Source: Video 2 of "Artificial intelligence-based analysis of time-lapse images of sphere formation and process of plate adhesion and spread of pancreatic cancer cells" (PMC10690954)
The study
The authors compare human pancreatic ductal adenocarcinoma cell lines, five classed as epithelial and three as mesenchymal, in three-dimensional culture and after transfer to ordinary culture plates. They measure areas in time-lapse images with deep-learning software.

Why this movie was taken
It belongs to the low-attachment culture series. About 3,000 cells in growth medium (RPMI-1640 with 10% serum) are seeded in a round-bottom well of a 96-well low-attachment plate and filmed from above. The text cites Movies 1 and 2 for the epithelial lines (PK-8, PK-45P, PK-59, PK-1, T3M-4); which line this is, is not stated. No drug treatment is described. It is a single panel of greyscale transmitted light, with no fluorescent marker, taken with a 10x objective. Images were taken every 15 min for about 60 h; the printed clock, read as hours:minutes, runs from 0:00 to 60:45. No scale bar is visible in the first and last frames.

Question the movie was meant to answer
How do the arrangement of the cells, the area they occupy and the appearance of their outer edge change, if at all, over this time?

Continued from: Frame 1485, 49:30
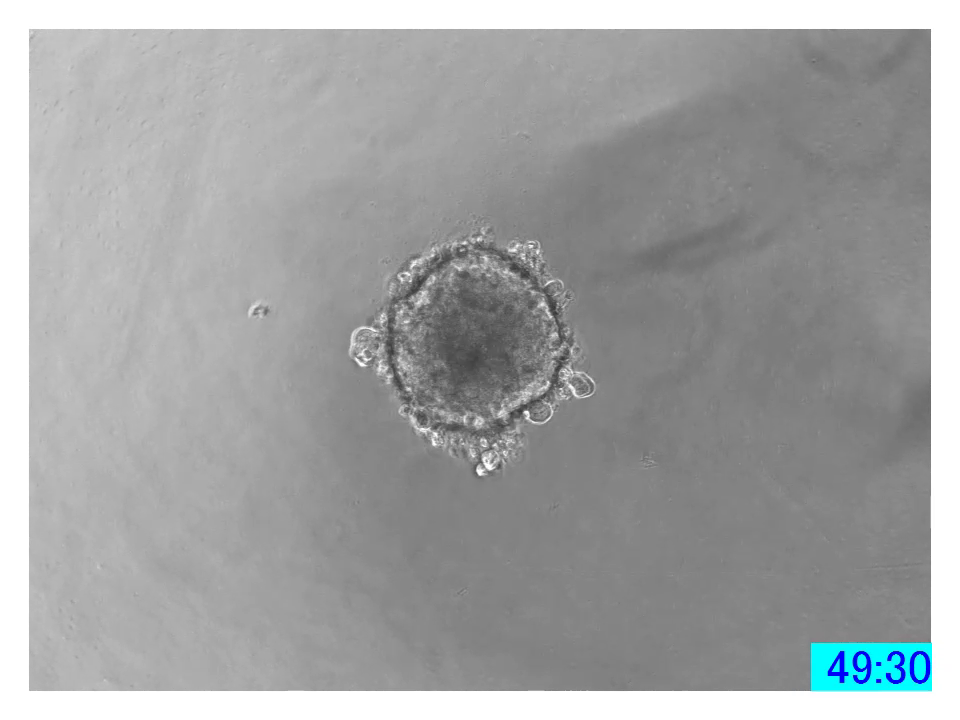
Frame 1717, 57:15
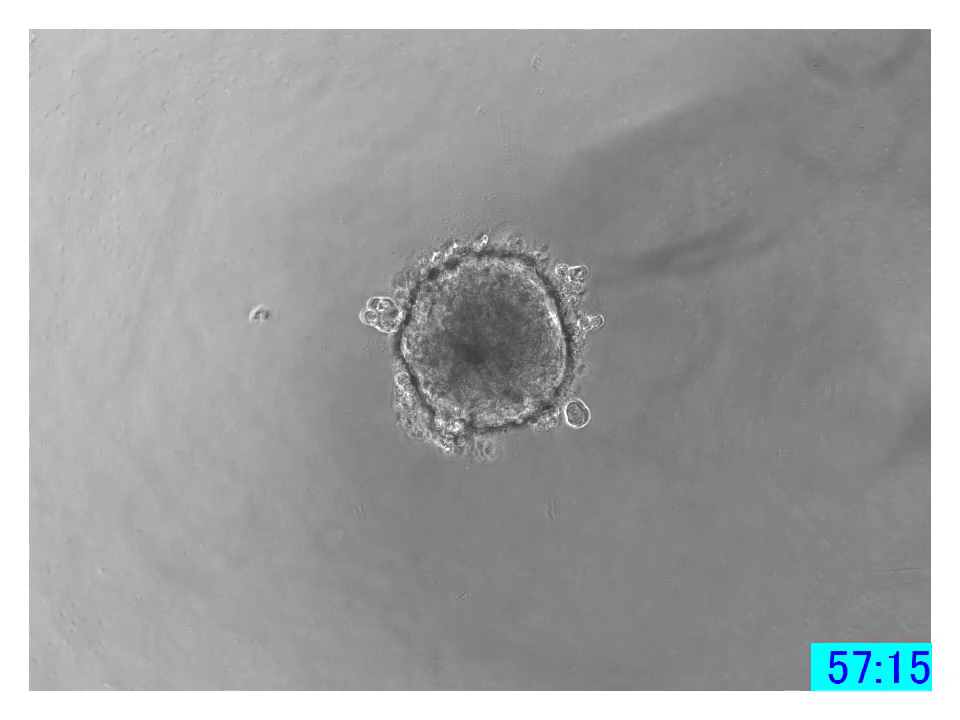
The spheroid keeps its compact form while the cells on its surface continue to blister and break up. The core loses at most about a twentieth of its area over nearly eight hours, so surface tension and packing resistance still appear close to balance. The contour becomes almost square around 52:00–54:45, then rounds partly again. Such reversible corners suit a deformable tissue with uneven tension, although its tilt as it turns could also alter the outline.

The fringe bodies and the core's texture move another 20–25° or so clockwise together, mostly before 53:45, and then only swing a few degrees back and forth. This stop-and-go turning fits passive rocking, without ruling out surface motility. The dark centre stays dark and its darkest spot shifts in the same sense, so it probably belongs to the tissue rather than to the optics.

On the right flank, a pale swollen body gives way to small beads by 55:45, consistent with blebbing or fragmentation. The lower right oval rounds up, barely touching the spheroid. The left body now looks like several rounded units, so I would favour a cell cluster or blebs over one cell enclosing others.

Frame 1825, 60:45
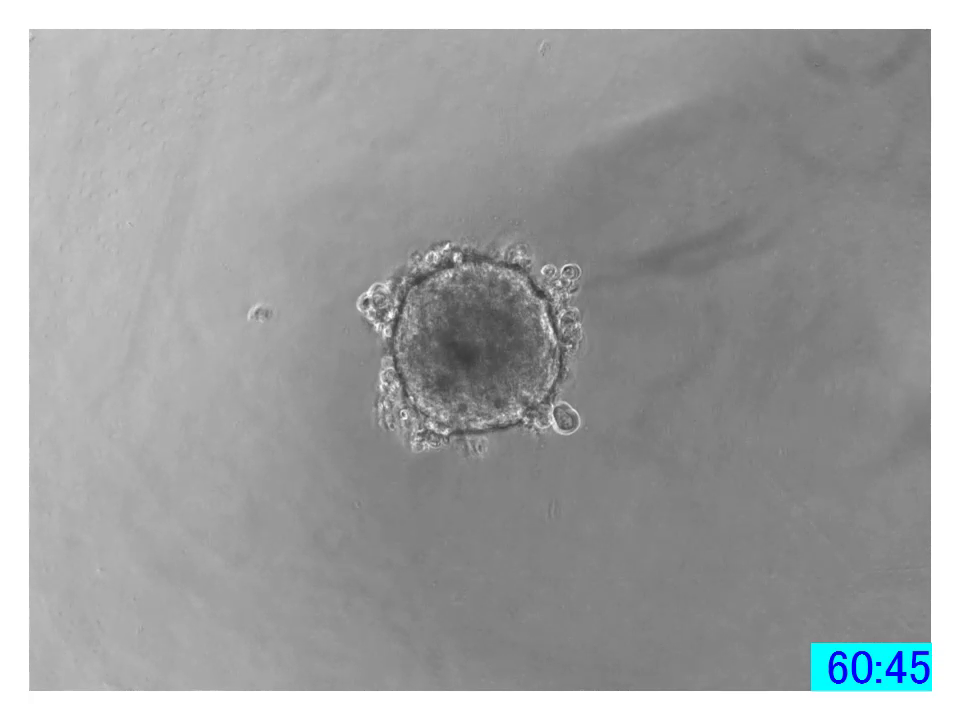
The spheroid ends the movie close to mechanical balance, while cells on its surface keep changing shape. The core's area changes by no more than a few percent, its contour stays continuous with blunt corners, and the earlier clockwise turning gives way to small swings with no net turn. Surface tension and packing resistance probably still offset each other, although slow growth could mask slow tightening.

The lower right oval changes shape repeatedly without leaving the spheroid: it is round at 58:00, elongated by 58:15–58:30, round again at about 59:00–59:30, and elongated from 59:45. The left cluster's rounded units also regroup from frame to frame. Repeated, reversible deformation within 15–30 minutes suggests active cortical contraction and blebbing, so I leaned too far toward simple break-up: some fringe cells may still be alive, though dying cells can bleb too.

Overall, these cells went from a loose disc to about an eighth of their 2:00 footprint, nearly all of it within the first 26 hours. The core gained a smooth edge, but the fringe never joined it completely. The dark centre cannot tell us whether its cells are healthy.

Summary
Denied a surface to grip, these pancreatic cancer cells hold one another and build a compact spheroid. At 0:00 they form a loose disc of separate round cells. By 2:00 neighbours cling in chains and clumps, and the sheet draws inward. From about 3:00 to 13:30 it contracts unevenly: notches, clefts and arms open, then mostly close again, as expected if contractile tension develops before contacts are strong. Gravity in the curved well probably helps gather the cells.

From about 14:30 the centre darkens and its cell outlines fade, consistent with layering and compaction. The last lobe is drawn in by 21:30, and by 24:00–26:30 a sharp contour surrounds most of the core. The core tightens by about another tenth by 34:15, then loses only about 6% more by 60:45, probably because surface tension meets resistance from packed cells. The finished spheroid rocks and turns as one body, core and fringe together. A fringe of round, swollen or blebbing cells stays outside. Junctions, actomyosin and viability were not labelled, so those mechanisms are inferred.

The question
The movie answers this clearly for arrangement, area and edge in this one unnamed line. The cells go from a loose disc (0:00) through a gapped, branched network (8:30) and a thick mass (19:00) to a compact spheroid (41:45, 60:45). Their shared footprint falls to about 15% of its 2:00 value by 26:30 and about 13% by 60:45; the disc at 0:00 is cut off by the field. The edge first becomes more ragged, then shortens and rounds while remaining beaded, and finally forms a smooth contour beneath attached loose cells. Two other movies of the study differ in pace and edge: in Movie 1 the mass is already compact by 8:30, whereas in Movie 3 the rim is still beaded and irregular at 60:45. Settling at the well bottom alone therefore probably does not set the outcome. Projected area cannot give height or cell number, and nothing here tests the cause.

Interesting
1. Clefts open and heal before compaction (about 3:00–13:30). Contraction may outpace junction strengthening, with contacts yielding and re-forming. In other epithelial lines, disrupting actin polymerisation strongly reduced aggregation (PMC6361217). The healing is clear; the cause is moderately likely. Blebbistatin should reduce clefts, whereas E-cadherin blockade should prevent healing; a motion-free control would test medium flow.

2. The core does not absorb its whole fringe (26:30–60:45), and some fringe bodies deform reversibly within 15–30 minutes. They could be weakly adhesive living cells, dividing cells or dying ones. Persistence is clear, their state is not. Live imaging with a caspase reporter, a membrane-impermeant dye and labelled E-cadherin would separate these.

3. Net growth may be small. If the core is spherical, its volume roughly matches that of about 3,000 seeded cells, and its area drifts slightly down after 34:15. In Movies 1 and 3 the footprint instead grows by roughly a fifth to a quarter between 19:00 and 60:45. Division here could be slow, balanced by death, or hidden by tighter packing or added height, which the second darkening of the centre from about 45:00 would allow. My confidence is low, because height is unseen. Side views, DNA content, and EdU and caspase staining over time would test it.

